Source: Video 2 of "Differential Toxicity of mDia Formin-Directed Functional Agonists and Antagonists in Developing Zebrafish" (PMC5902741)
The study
The authors put small molecules or peptides that inhibit or activate mDia formins (regulators of actin and microtubules) into the medium of living zebrafish embryos and screen for developmental toxicity.

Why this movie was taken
It is the vehicle control in a series on blood flow, alongside untreated embryos and embryos given the formin inhibitor SMIFH2 at several doses. The embryo, 48 h post-fertilization at the start of treatment, was kept in DMSO without inhibitor for 4 h, anaesthetised with tricaine and imaged live for 10 s. Single greyscale transmitted-light view, apparently without a fluorescent marker; the strain is not stated for this movie. The authors say it shows the cardinal vein near the urogenital opening and yolk extension (legend and text differ on the exact position). 150 frames; printed clock 12:42:31 to 12:42:41 PM. Scale bar 100 µm.

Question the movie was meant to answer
What is blood flow like in this region in a vehicle-treated embryo?

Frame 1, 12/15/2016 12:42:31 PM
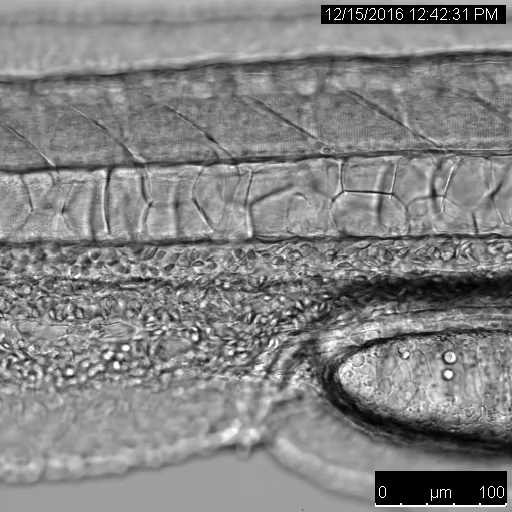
The trunk-tail junction of this embryo carries blood in two opposing streams. In zebrafish of this age, the heart drives erythrocytes tailward through the dorsal aorta, just under the notochord, and they return headward through the caudal and then cardinal vein beneath it. The yolk extension ends here beside the urogenital opening, so the head lies toward the yolk side. Above the vessels, the notochord's large vacuolated cells press against one another and stiffen the axis, and striated, segmented muscle flanks the trunk. Tailward of the yolk, the vein probably breaks into channels among stromal and blood-forming cells, which would explain the mixed round and refractile cells there.

Flow depends on heartbeat, open endothelial tubes and deformable blood cells. Formins assemble actin and influence microtubules, so inhibiting them could disturb any of these. This embryo received only DMSO for 4 h and should give the solvent baseline for the SMIFH2 embryos.

Its tissues look intact: notochord cells remain turgid, muscle boundaries are regular, and many oval cells, most likely erythrocytes, fill the aortic space and crowd the venous region below. Crowding could mean brisk transport or stasis; a single frame cannot tell, so displacement of individual cells in later frames must decide.

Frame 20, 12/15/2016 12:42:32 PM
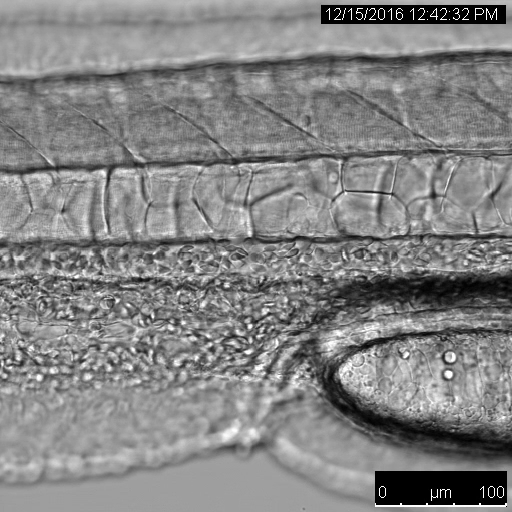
Blood is circulating in pulses, so the crowding noted earlier reflects transport rather than stasis. The aortic erythrocytes run tailward. Twice, about 0.6 s apart, they slow together to roughly 100–120 µm/s, and between these slow phases they surge at several hundred µm/s. That rhythm is most simply the heartbeat reaching the trunk. The refractile cells in the venous channels run the other way, headward, at about 120–200 µm/s, while notochord walls and muscle boundaries hold still.

Clear, elongated islands between the venous channels stay put while blood cells pass around them, supporting a branched vein threaded through stroma. One round cell also remains there amid the traffic, perhaps a resident macrophage or blood progenitor.

Narrow branches are perfused too, and not all in one direction. In the intersegmental vessel just tailward of the yolk tip, small cells, probably erythrocytes, climb dorsally over the notochord and into the muscle. One segment farther tailward, another cell descends from the dorsal muscle across the notochord. The first branch is therefore feeding and the second draining, like the alternating arteries and veins known from other zebrafish trunks (PMC6294260).

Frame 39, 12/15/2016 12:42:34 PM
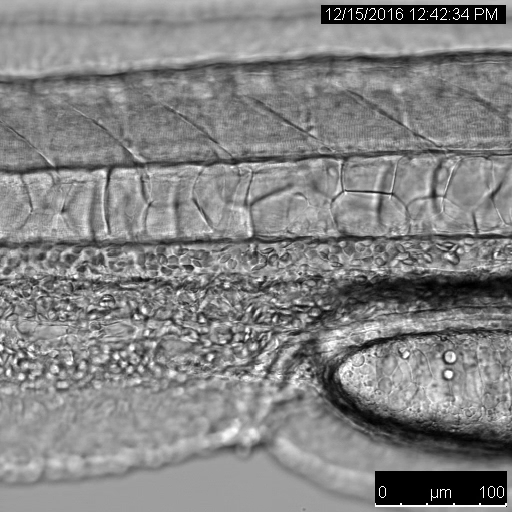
The heart delivers two more beats to the aorta, and blood never stops between them. The aortic erythrocytes slow together twice, about 0.6 s apart, to roughly 90–100 µm/s, still moving tailward, and between slow phases they run too fast to follow singly. They appear variously as broad ovals and thin spindles, probably flattened cells seen face-on or edge-on as they turn in the flow. There is no stationary clump in the aorta.

In the venous plexus, blood cells keep passing headward around the fixed stromal islands. The resident round cell also stays put; its changed appearance now probably reflects a blood cell crossing it, which favours an attached cell over a stalled erythrocyte.

The intersegmental branches keep to different directions. Small cells climb in the vessel near the yolk tip, and others leave the aorta two segments farther tailward and rise toward the muscle. In the vessel between them a cell finishes its descent over the notochord. Above the yolk extension, a round cell rises to the notochord's dorsal edge and then sways there instead of passing on. Notochord and muscle hold still, so tissue movement does not explain any of this.

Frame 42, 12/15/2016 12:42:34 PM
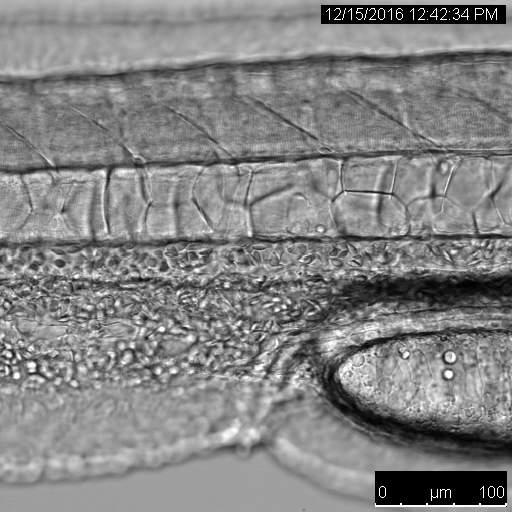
Several intersegmental vessels carry blood cells at once. Small round cells, most likely erythrocytes, lie at or near the notochord's dorsal edge along three segment boundaries, and another lies over the lower notochord. At the tailward-most of these boundaries, two segments beyond the yolk tip vessel, a cell climbs from the notochord into the muscle. Near the yolk tip, cells climb in close succession. Above the yolk extension, the round cell only sways at the notochord's edge, so presence there does not prove passage. Aortic pressure is thus driving cells into at least two narrow branches.

The aortic stream is slowing toward the end of a beat. Its erythrocytes shift tailward by nearly 40 µm in about 0.2 s, dropping from roughly 220 to 140 µm/s, so the same groups remain in the vessel rather than being replaced.

Venous cells keep moving headward around the stromal islands. Beside the yolk extension, spindle-shaped cells briefly line up along the vein, consistent with channels converging there, while the resident round cells stay put. Nothing here suggests obstructed flow in this DMSO embryo's main vessels.

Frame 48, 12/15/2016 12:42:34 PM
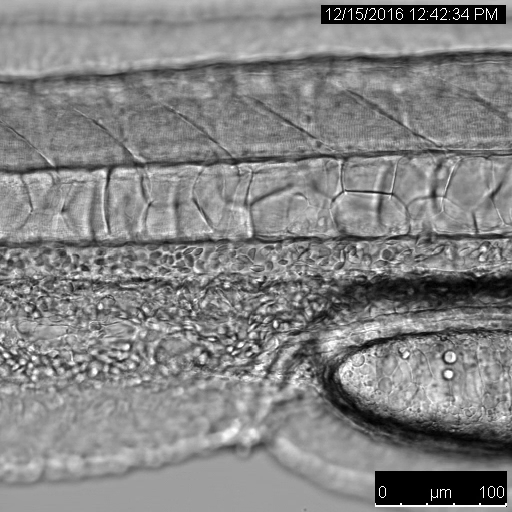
The intersegmental vessel near the yolk tip carries blood dorsally in step with the aortic pulse. Over the first views, one erythrocyte climbs the lower notochord at about 90 µm/s, then it jumps at about 250 µm/s. Cells ahead of it cross the notochord's dorsal edge and string out within the muscle. Two segments farther tailward, the cell seen earlier also moves on dorsally and another takes its place. Above the yolk extension, by contrast, the round cell is still near the notochord's edge, swaying without passing. Upward passage fits aortic pressure feeding arterial intersegmental vessels; the swaying cell probably sits where the driving pressure is nearly balanced or its path is narrow.

The aorta shows why the climb quickens. Its erythrocytes creep tailward at about 90–110 µm/s, then accelerate within a few views to several hundred µm/s, as expected when the ventricle ejects.

In the upper venous channel cells continue headward while the round cell holds its place. Stromal islands remain fixed, and neither main vessel shows stasis.

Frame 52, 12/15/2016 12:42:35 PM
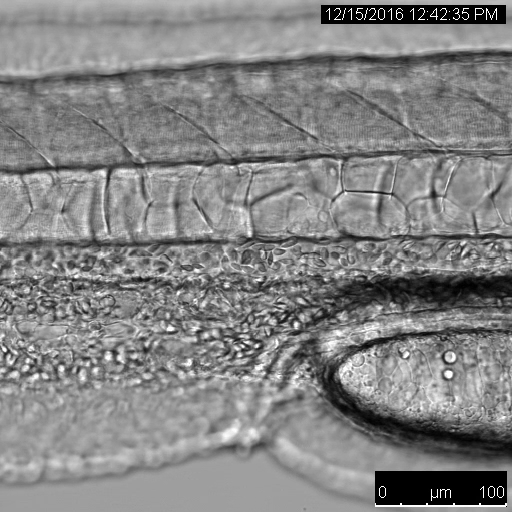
The aortic surge is dying away. Erythrocytes across the vessel decelerate together, from roughly 300 to about 130 µm/s over this interval, still running tailward. A thin, spindle-shaped erythrocyte near the lower wall becomes traceable only in the last views because the whole stream has slowed between heartbeats, not merely because it lies near the wall.

The intersegmental vessel just tailward of the yolk tip is being resupplied. The leading small cells have moved up through the muscle, and two round cells lie over the notochord, one low and one near its dorsal edge. Both inch upward as the aorta slows, consistent with single-file entry driven by arterial pressure.

In the upper venous channel, the round cell noted earlier stays put while others pass headward, which favours adhesion over brief slowing. Just headward of it a nearly cell-free patch opens, probably a plasma gap between groups of erythrocytes, since neighbouring venous cells keep rearranging.

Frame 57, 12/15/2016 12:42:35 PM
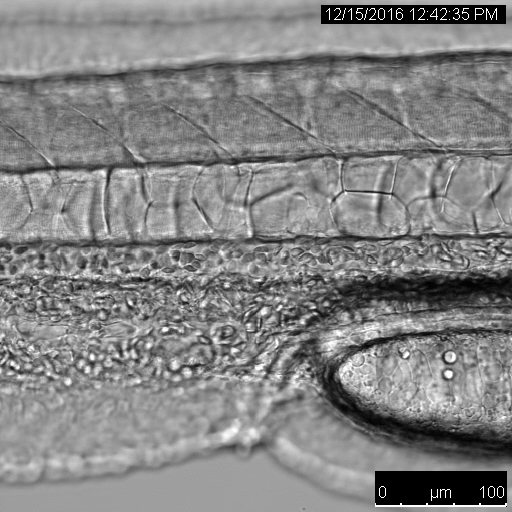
A fresh group of blood cells sweeps into the venous channels, so the nearly cell-free patch noted earlier was a passing plasma gap rather than a blocked branch. Within about 0.3 s, curved, closely packed erythrocytes fill it, moving headward at about 110–150 µm/s. Closer to the yolk extension, cells line up along the upper side of a stromal island and outline it, so blood divides around this fixed tissue. At the island's headward end several cells end up in a rounded cluster, probably turning where channels rejoin.

The next heartbeat reaches the aorta. Its erythrocytes begin near 90 µm/s and accelerate tailward to roughly 400–500 µm/s within the interval, so their changing outlines accompany a speeding stream, not a slowing one.

The intersegmental vessel near the yolk tip responds to the same push. The two cells over the notochord, nearly still at first, are carried upward into the muscle, and new cells follow them from below. The resident cell between the lower venous channels remains in place.

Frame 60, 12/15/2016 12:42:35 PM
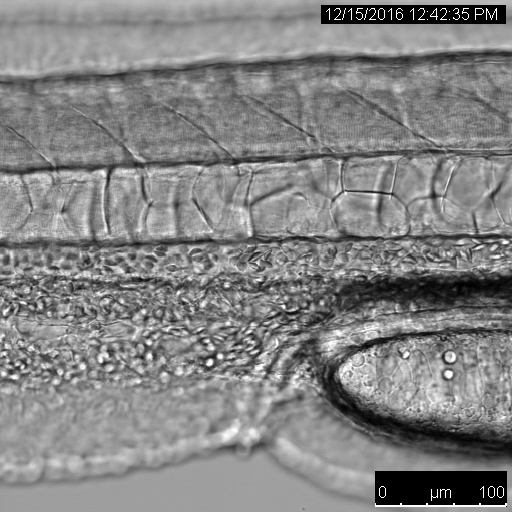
The venous stream is clearing its own junction: the rounded cluster at the headward end of the lower stromal island has broken up, so those erythrocytes were turning through a bend, not lodging. Within about 0.2 s they give way to elongated cells lying obliquely between the island and the yolk extension, probably aligned by flow where the branches funnel into the cardinal vein. The island remains fixed, and the round cell in the upper channel holds its place for the whole interval, further supporting adhesion.

In the aorta, the sharply outlined group steps tailward by roughly 20 µm between two views, about 300 µm/s, then slows to about 190 µm/s. This is the stream decelerating after a beat, so the slower track noted earlier differs mainly in phase, not necessarily in its distance from the wall.

One segment tailward of the yolk tip vessel, an erythrocyte slides ventrally through the muscle to the notochord at about 150 µm/s, confirming that this intersegmental vessel drains blood while its neighbour supplies it.

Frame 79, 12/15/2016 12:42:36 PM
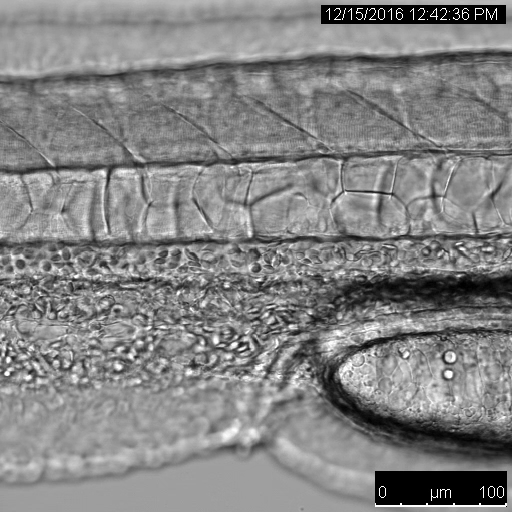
The heart delivers two clear beats during this interval, so the DMSO embryo still shows sustained, pulsatile perfusion. Aortic erythrocytes slow to about 110–120 µm/s twice, roughly 0.6 s apart, and surge at several hundred µm/s between. Cells that look smeared midway and sharp by the end fit a faster stream giving way to a slow phase.

A full supply-and-return loop is visible above the aorta. One segment tailward of the yolk tip vessel, two erythrocytes in turn descend from the dorsal muscle across the notochord toward the main vessels. In the yolk tip vessel, cells rise over the notochord and through the muscle. Farther tailward, a dark cell inside the muscle hardly moves from beat to beat, so that branch is nearly slack at present.

Venous blood arrives in uneven groups. Refractile cells gather tailward of the lower stromal island, appear along its upper side, and then give way to a looser arrangement while travelling headward around fixed tissue. The resident cell between the lower channels does not move.

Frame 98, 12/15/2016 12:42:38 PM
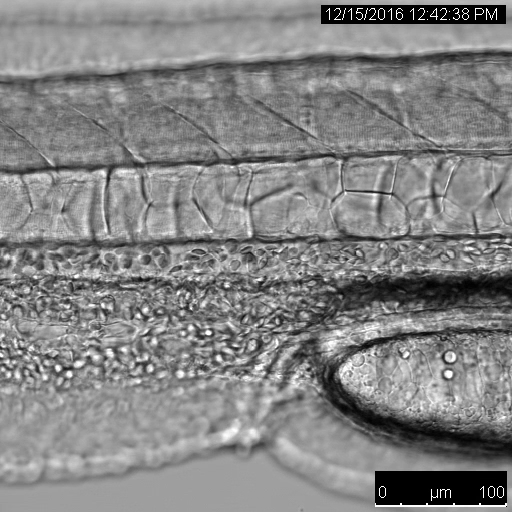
The heart's pulse gates the trunk's narrow branches. In the vessel just tailward of the yolk tip, erythrocytes hover over the notochord and at the muscle's ventral edge while the aorta is slow, then are swept dorsally with each surge; this happens twice here, about 0.6 s apart. The second surge carries up a tight file of four or five cells, which ends the interval stacked like beads higher in the muscle. Two segments farther tailward, a cell also climbs from the aorta over the notochord and reaches the dorsal muscle.

The aorta remains packed as it cycles between about 100–120 µm/s and several hundred µm/s, always tailward. Its tailward cells look smeared midway while the headward ones are sharper, so sharpness alone does not reliably report speed; displacement does.

In the upper venous channel, a rounded profile persists amid traffic, again favouring adhesion. Refractile cells repeatedly line the lower island's upper edge, then move headward, without lasting blockage.

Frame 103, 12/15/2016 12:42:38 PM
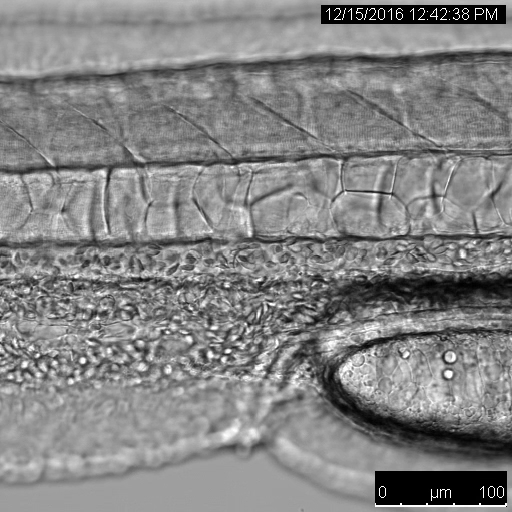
The upper venous channel keeps blood moving past a cell that does not travel with it. The round cell noted earlier is partly masked as erythrocytes cross it, then reappears in the same spot. The coarsely textured patch farther headward behaves differently: its contents reshape and thin out within about 0.3 s. It is more likely the mouth of a narrow side channel, where erythrocytes bunch as they come down from beside the aorta to join the vein, than one adherent cell. The channel may be the outlet of the draining intersegmental vessel, but its upper end is hidden by the aorta.

In the aorta, loosely spaced flattened erythrocytes creep tailward at about 110 µm/s, then surge at several hundred µm/s and begin to slow again: one heartbeat.

Cells keep streaming headward around the lower stromal island. By the end, slender cells lie obliquely where the branches converge beside the yolk extension, probably reoriented by flow. The beaded file in the intersegmental vessel near the yolk tip has passed on dorsally, so those cells did not lodge.

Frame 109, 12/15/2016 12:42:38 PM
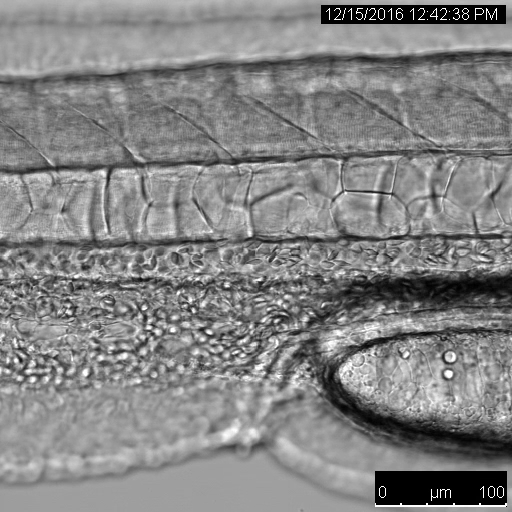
The venous plexus is sending another group of erythrocytes around its fixed stroma and headward. Closely packed, refractile cells gather tailward of the lower stromal island, stretch obliquely up its side, then line its upper edge within about 0.15 s. If this is one advancing group, it moves at roughly 100–150 µm/s. By the end, cells fill the gap between the upper and lower islands, which probably serves as a cross-connection letting blood pass between channels.

In the upper channel, the round cell holds position for the whole 0.4 s. At the textured patch headward of it, several small cells regroup and new ones arrive, supporting a side channel's mouth.

The aortic stream slows tailward from about 220 to 110 µm/s as packed, rounder-looking cells pass, then quickens at the very end. The intersegmental vessel near the yolk tip follows suit: one erythrocyte climbs from the lower notochord to the muscle, covering about 50 µm at an average near 140 µm/s and slowing as it goes. Circulation continues without stasis.

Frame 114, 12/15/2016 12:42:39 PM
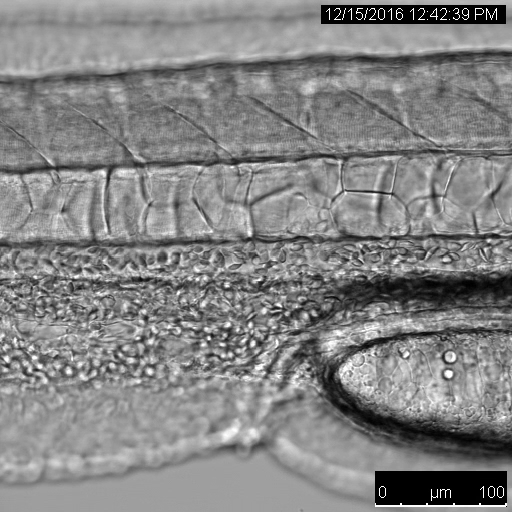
The aorta is again loading cells into its dorsal branches as a beat decays. In the intersegmental vessel just tailward of the yolk tip, earlier cells are carried into the muscle during the surge, and late in this roughly 0.3 s interval a small round erythrocyte appears over the lower notochord and rises at about 100 µm/s. Two segments farther tailward, a cell enters another branch from the aorta. In the tailward-most branch, a small cell lingers near the notochord's dorsal edge, perhaps slowed where the vessel bends.

Blood also returns between these branches: in the vessel one segment tailward of the yolk tip one, a dark erythrocyte slides ventrally through the muscle at roughly 200 µm/s. Supply and drainage thus alternate along the trunk.

In the aorta, cells first race at about 500–600 µm/s, then a group of dark, broad erythrocytes becomes traceable as it slows to about 230 µm/s, always tailward.

Venous cells keep moving headward around fixed stroma, briefly clearing from the lower island's surface. The round cell in the upper channel again holds its place, though passing cells partly mask it.

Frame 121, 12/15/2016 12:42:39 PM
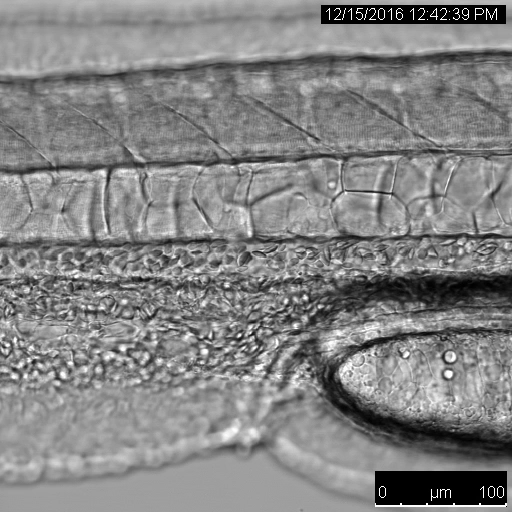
One heartbeat can be followed through aorta and branches together. A knot of dark, broad erythrocytes in the aorta drifts tailward, slowing from about 180 to 100 µm/s, and is then swept away as the stream surges at several hundred µm/s. During the slow phase an erythrocyte in the intersegmental vessel two segments beyond the yolk tip vessel creeps beside the notochord; with the surge it shoots to the dorsal edge. Near the yolk tip, another small cell climbs over the notochord at roughly 150–350 µm/s at the same moment. The shared timing makes arterial pressure the simplest cause.

In the vessel between them, an erythrocyte descends past the notochord, slowly at first and faster with the surge, so the pulse is also felt on the draining side.

The upper venous channel shows clear return flow: a file of curved, stacked erythrocytes advances headward at roughly 120–200 µm/s past the persistent round cell. Below it, refractile cells keep streaming around the fixed island toward the yolk-side junction, with no lasting blockage.

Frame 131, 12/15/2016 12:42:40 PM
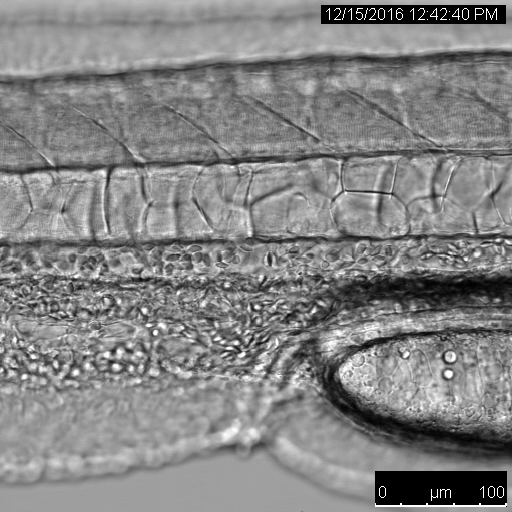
Another full heartbeat passes down the aorta. Erythrocytes slow tailward from about 300 to 110 µm/s, surge at roughly 500–700 µm/s, then become traceable again. Dense packing at the start gives way to flattened cells separated by clear plasma, so the number of cells per beat varies.

The branches wait for the same push. Near the yolk tip, cells pass from the notochord into the muscle, where a dark erythrocyte rises slowly at about 100 µm/s until the surge sweeps it upward. Two segments farther tailward, a cell pauses at the notochord's dorsal edge through the slow phase and then shoots dorsally. In the vessel between them, an erythrocyte travels the opposite way, from the dorsal muscle down to the lower notochord, returning blood.

In the venous plexus, refractile cells stretch over the lower island and regroup on its tailward side, while slender cells lie obliquely at the yolk-side junction. The round cell in the upper channel reappears as traffic thins, again favouring adhesion.

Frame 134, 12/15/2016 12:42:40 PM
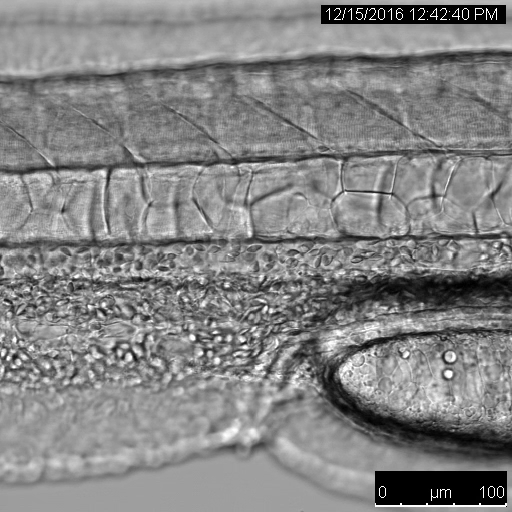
The aortic stream is slowing toward the end of a beat. Over about 0.2 s its erythrocytes move tailward by roughly 30 µm, falling from about 170 to 130 µm/s, and a cluster of dark, tilted cells can be followed over the last views. Clear plasma opens on the yolk side behind denser blood, so the heart is still delivering cells unevenly.

In the plexus, a refractile cluster tailward of the lower island breaks up and another forms nearby, while cells curve over the island's upper edge and gather at its headward end, consistent with venous return. The round cell in the upper channel holds its place. A small dark oval cell between aorta and vein does too; it might be an endothelial or emerging blood stem cell, but its identity is unknown.

Near the yolk tip, a small oval cell appears at the muscle's ventral edge, probably the next erythrocyte in that intersegmental vessel.

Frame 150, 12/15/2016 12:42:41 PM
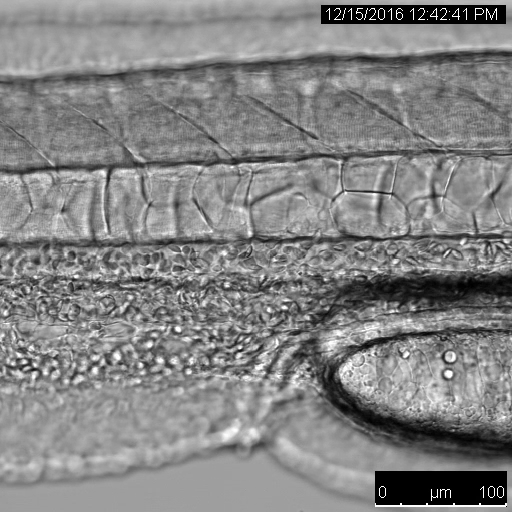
The plexus passes another batch of erythrocytes into the cardinal vein. Refractile cells first ring the lower stromal island, then crowd over its upper edge and form oblique files reaching up beside the yolk extension. Those files thin out again as the lower channel refills tailward of the island, as expected for uneven headward return around fixed tissue.

The aorta carries two more beats, with slow phases near 100–110 µm/s about 0.6 s apart and surges of several hundred µm/s between; a clear plasma pocket near its tailward part is swept away within about 0.15 s. Near the yolk tip, cells pass dorsally into the muscle, and two segments farther tailward another climbs from aorta to dorsal muscle.

Not every branch conducts steadily. In the tailward-most vessel a dark cell within the muscle slips back ventrally, and above the yolk extension a round cell rises to the notochord's edge and falls back.

The dark oval cell between aorta and vein never shifts, so it is probably part of the vessel wall or attached to it. As the recording closes, the DMSO embryo has shown sustained, pulsatile flow at about 95 beats per minute, without visible stasis in its main vessels.

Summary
The heart drives blood tailward through the dorsal aorta in regular pulses. From 12:42:31 to 12:42:41 the aortic erythrocytes slow together every 0.62 s or so, to about 100 µm/s, and surge between at roughly 500–700 µm/s; the surge figure is rougher because few cells can be matched then. They never stop. Blood returns headward, with a gentler pulse, at about 110–200 µm/s in the upper venous channel and 170–300 µm/s in the cardinal vein beside the yolk extension.

The narrow branches form supply-and-return loops. The intersegmental vessel just tailward of the yolk tip and the one two segments farther tailward carry cells dorsally. The vessel between them carries cells ventrally, for example at 12:42:32, 12:42:35–36 and 12:42:39–40. Along the dorsal connecting vessel, cells move from both feeding branches toward the draining one. Climbing cells pause in the aorta's slow phase and jump with its surge, clearly at 12:42:37 and 12:42:39.

Throughout, venous blood divides around fixed stromal islands and arrives in denser and looser groups, so brief cell-poor gaps refill. Notochord and muscle stay still and intact.

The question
The movie answers the question for this embryo: flow near the urogenital opening is sustained and pulsatile for all 10 s, at about 95 beats per minute, without stasis in aorta or vein. Directions are well supported: tailward in the aorta, headward in the vein, and dorsal or ventral according to the intersegmental vessel. Two branches conduct poorly: one tailward cell advances beat by beat and later slips back, and one above the yolk extension sways without passing.

The companion untreated embryo, measured the same way, pulses at about 88 per minute with the same tailward aortic flow, so DMSO brings no obvious slowing. Another study reports 142 per minute at 48 h and 28 °C (PMC8589177); anaesthetic or a cooler stage could explain the lower rate here, but neither was tested. One embryo per condition, with a likely but uncertain treatment match, cannot exclude a small solvent effect, and the SMIFH2 movies are needed to judge the inhibitor.

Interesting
1. Neighbouring intersegmental vessels run in opposite directions. In other embryos, initially arterial vessels are remodelled so that veins come to lie between arteries (PMC6294260). Direction here is secure for the two feeding vessels and the draining one between them; that the slack or swaying branches are still choosing a fate is a guess. Following the same vessels for a day in an arterial–venous double reporter would test it.

2. A round cell in the upper venous channel, and another between the lower channels, stay put for all 10 s while blood passes. They may be macrophages or blood progenitors lodged in the caudal niche. Their persistence is certain, identity is a guess. Imaging mpeg1 and cd41 reporters with a vessel marker could test it.

3. A dark oval cell between aorta and vein stays still throughout. It could be ordinary endothelium or a blood stem cell emerging from the aortic floor, where such cells are known to arise (PMC4998007). Confidence in the latter is low. A kdrl and runx1 double reporter, followed for hours, would distinguish them.

